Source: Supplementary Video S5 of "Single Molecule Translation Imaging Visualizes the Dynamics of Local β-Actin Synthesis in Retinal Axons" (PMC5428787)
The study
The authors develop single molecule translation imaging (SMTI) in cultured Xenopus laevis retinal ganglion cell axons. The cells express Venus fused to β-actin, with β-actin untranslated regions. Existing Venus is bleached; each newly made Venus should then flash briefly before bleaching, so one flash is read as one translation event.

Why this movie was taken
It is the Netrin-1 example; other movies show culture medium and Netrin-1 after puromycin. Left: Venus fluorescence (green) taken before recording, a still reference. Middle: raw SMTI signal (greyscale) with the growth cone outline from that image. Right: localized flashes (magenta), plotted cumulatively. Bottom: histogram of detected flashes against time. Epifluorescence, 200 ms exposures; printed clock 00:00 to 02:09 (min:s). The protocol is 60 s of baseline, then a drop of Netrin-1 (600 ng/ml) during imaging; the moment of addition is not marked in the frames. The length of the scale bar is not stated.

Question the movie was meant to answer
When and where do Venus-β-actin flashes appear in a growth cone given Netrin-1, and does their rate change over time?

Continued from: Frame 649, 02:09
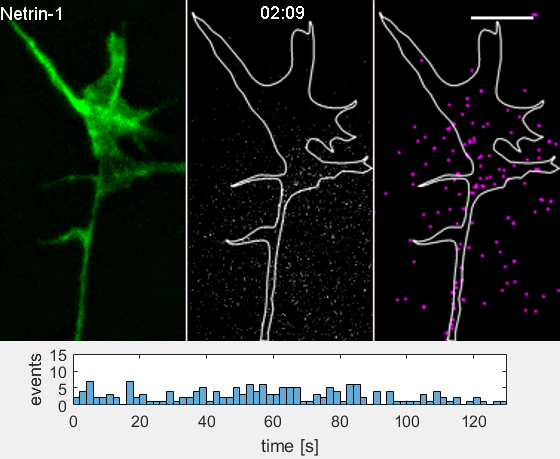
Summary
A retinal ganglion cell growth cone, far from the soma, can make its own actin from transported β-actin mRNA. Here each new Venus-β-actin should flash once Venus matures, so flashes lag synthesis. Detections begin in the first seconds, before nominal Netrin-1 addition at 60 s, fitting resting synthesis plus some leftover Venus. Counts come in clusters (7 at 4–6 and 16–18 s), fall to about 1 per bin near 22–28 s, then build from about 36 s. The busiest stretch, 48–68 s, averages about 2.2 per second and straddles the nominal addition, but two-thirds of its visible marks lie off the axon, where a few bright objects are counted repeatedly. After 96 s output falls to about 0.5 per second. Within the axon, sites are densest at the growth cone's base and in the shaft, spread through the palm, and nearly spare the leading process. The fixed outline cannot show growth or turning.

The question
Partly. The final cumulative map (02:09) shows where: per unit area, the base and shaft hold about nine and seven times the density of the surroundings, and the palm about three. The histogram at 02:09 shows when: about 1.5 counts per second before 60 s, 1.6 from 60 to 90 s and 0.8 afterwards. Marks in or on the axon alone run at about 0.6 per second before 60 s and 0.4 after, so the movie does not show that Netrin-1 raised synthesis. The control examples give fewer total counts (about 0.5 per second with medium, 0.7 after puromycin), but their rates do not rise after 60 s either. The puromycin-treated growth cone still flashes inside its outline, so not every flash is a new protein. A background surge near 9–10 s recurs in all three movies; if it marked the drop, the baseline would be only seconds long, and even then the axon's busiest ten seconds are the first. Venus maturation and the short recording also matter: in other work Netrin-1 frees ribosomes from DCC within 2 min (PMC6894925) and β-actin mRNA delivery peaks at 4–6 min (PMC6139529).

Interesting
First, the leading process holds some of the brightest Venus-β-actin yet has only about one mapped site. Actin there may be made elsewhere and delivered by diffusion or flow, then retained in filaments. Confidence is low, because the raw background is dimmer there, a few bright spots went uncounted, and both control growth cones do show sites in their leading processes. Even illumination, β-actin mRNA imaging and puromycin-based labelling of new β-actin could test it.

Second, sites recur at the growth cone's base, in the palm and just outside its margin; one small part of the palm is marked five times between 64 and 120 s. Held mRNAs translated repeatedly could do this, and β-actin mRNA does gather in the central growth cone (PMC6139529). Confidence is low: some flashes visibly blink or last two to three seconds. Imaging tethered mRNA with nascent peptides, and comparing repeats with Venus blinking in fixed axons, would help.

Third, sites form a file along the narrow shaft and near the roots of its side protrusions. In retinal axons in vivo, new β-actin forms hotspots at branch points beside docked RNA (PMC5563073), so these could supply branches. Confidence is moderate for shaft enrichment in this axon, which the medium control scarcely shows, and low for a branching role. Area-corrected rates across many axons and live branch tracking with local translation block could test both.

